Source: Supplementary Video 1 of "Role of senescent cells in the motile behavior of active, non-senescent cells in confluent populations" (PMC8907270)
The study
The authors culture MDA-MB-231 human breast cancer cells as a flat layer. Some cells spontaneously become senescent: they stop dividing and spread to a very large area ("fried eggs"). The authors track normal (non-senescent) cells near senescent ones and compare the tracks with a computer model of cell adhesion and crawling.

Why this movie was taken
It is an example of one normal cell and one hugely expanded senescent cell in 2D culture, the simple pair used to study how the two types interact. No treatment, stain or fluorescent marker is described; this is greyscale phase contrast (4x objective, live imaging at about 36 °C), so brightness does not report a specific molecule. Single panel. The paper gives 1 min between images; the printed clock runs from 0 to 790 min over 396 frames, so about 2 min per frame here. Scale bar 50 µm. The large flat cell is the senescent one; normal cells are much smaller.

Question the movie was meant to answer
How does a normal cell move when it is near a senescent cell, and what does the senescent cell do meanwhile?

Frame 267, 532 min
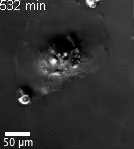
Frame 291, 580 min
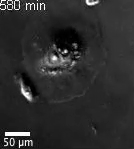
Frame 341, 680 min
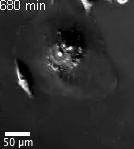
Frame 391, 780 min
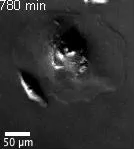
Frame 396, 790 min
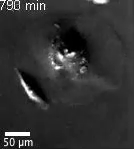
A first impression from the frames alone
A small rod-like particle is carried straight toward the senescent core, a possible natural tracer of inward lamellar flow. Seen: a small bright rod lies near the upper margin at 698 min and can be found again at 722, 744, 766, 780 and 790 min, each time closer to the core. It covers roughly 35-40 µm in about 92 min (about 0.4 µm/min). It hardly moves sideways, and the bright body moves only a few µm. Free debris in this movie crosses the field within a few frames, so this particle behaves as if attached. A fainter spot on the upper lamella seems to approach the core at a similar rate between about 496 and 580 min, but its identity is less certain. Established: objects bound to the dorsal surface of a lamella can ride rearward actin flow. Inference: the senescent lamella keeps a slow inward conveyor, so a nearly constant outline may hide continuous assembly and inward flow. The notes do not describe this.

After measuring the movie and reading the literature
Debris rides inward on a retracting senescent cell
In one giant senescent cancer cell, a speck near the edge is carried about 40 µm toward the cell's centre, but where the edge can be seen it is mostly pulling back at the same time, so this does not show a steady hidden conveyor under a still outline.

A giant senescent breast cancer cell fills most of this movie. In the last 100 minutes a small bright rod travels from its upper edge toward its core. The first reader saw a possible tracer of a slow inward conveyor hidden beneath a nearly constant outline. Everything below rests on two specks in one cell. What moves them is untested: there is no marker, no inhibitor and no second real movie.

The rod is real. It is found in every frame from 346 to 396 and covers 20 px (40 µm) between frames 350 and 396, with almost no net sideways motion. Bright marks in the core move only 3-4.5 px the same way, so most of the approach is not a shift of the whole cell. Its speed is uneven: fast at first, nearly stalled at frames 353-366, then about 0.4-0.5 µm/min.

The hidden-conveyor idea is weaker. From frame 361 the upper margin is in view and also moves inward, on average at 0.37 px/frame against 0.45 for the rod. Their separation grows by only about 2 px in 70 minutes. By the end, the ground beyond this line has the brightness of bare dish. Other margins move widely, so the outline is not constant. The match holds only on average, however: at frames 361-366 the margin moves and the rod hardly does, and later the rod is the faster. Before frame 361 the margin is outside the image, so the rod's fastest phase cannot be assigned.

An earlier, fainter spot can be followed, with weak stretches, from frame 249 to 315. It is nearly still at first, then moves in at 0.40 px/frame while the left margin retracts at 0.43, with a gap that varies between about 7 and 11 px. When that margin springs out again from x 29 to x 16, the spot stays put. That is one re-extension, so a ratchet is only suggested. A dot beside the core moved outward at frames 320-350, so inward motion is not universal.

Surface attachment is likely but uptake into the cell is not excluded. The source paper describes neither the particle nor any flow in the parts read and in Fig. 1d, which shows this experiment. The group's 2018 paper on such cells already reports ceaseless waves directed toward the core, and daughter cells moving over the body to the core at 38.7 µm/h. Lamellar flow of 0.05-2.5 µm/min is known in other cells. This is a modest new case of known behaviour. Inert beads on these cells would test whether passive carriage contributes to the delivery ascribed to chemotaxis.

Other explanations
1. Steady rearward conveyor beneath a nearly constant outline (the reader's inference): about 15% as stated. For: net inward motion; the rod outruns the margin late; the speck does not return. Against: rod speed varies about sevenfold, the speck stalls at about frames 297-315, and the outline is not constant: the right margin advances about 20 px and the bottom margin swings about 10 px up and back. Continuous retrograde flow of variable speed that also pulls in the margin is not separable from my explanation with these data.
2. Intracellular vesicle or engulfed fragment moved inside the cell: about 12%. These images cannot tell dorsal from internal.
3. Stage drift or whole-cell shift as the full cause: about 5%. The core moves only 3-4.5 px and right and bottom margins move differently; but the core and the normal cell (centroid y 82.7 to 90.7) do shift the same way, so it explains perhaps a fifth of the displacement.
4. Free debris or fluid drift: under 5%. Slow tracks at about 0.4 µm/min over 50-66 frames.
5. Video-compression copying of old pixels: under 5%. The rod turns and advances progressively.

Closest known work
Nearest: PMC6043561 (opened), the same group's 2018 paper on the same kind of senescent MDA-MB-231 cells. Same: it states that a 'ceaseless spatiotemporal wave is present all over the body and directed towards the core', and that rounded daughter cells climb the ruffled margin and move over the body to the core at 38.7 µm/h (0.65 µm/min; here about 0.4). Differs: cargo there is living cells and the explanation is chemotaxis plus weakened adhesion. Left as new: only that passive-looking specks also move inward, measured against the margin, in one cell.
PMC2535565 (opened): lamellum flow 0.05-2.5 µm/min, also seen with phase-contrast features, in spreading fibroblasts and B16 melanoma; same range, not senescent.
PMC5299216 (opened): coated beads on 3T3 lamellipodia move rearward with actin at about 46 nm/s (2.8 µm/min); faster, not senescent.
PMC5705165 (opened): a model in which centripetal actomyosin flow itself retracts the margin; theory only.

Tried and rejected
Bare-dish phase correlation for drift: no usable texture. The claim of a nearly constant outline: rejected, margins move widely. Treating the bright flash near 496 min as only transient debris: rejected, because a weaker spot can be followed from it to frame 315, with doubt over identity at the gaps. Automatic left-margin tracking after about frame 306 locked on a wrong peak and was replaced by listed peaks. Searches for bead or debris transport on senescent cells gave no direct match. Moment-by-moment coupling of rod and margin: not supported, only the average matches.

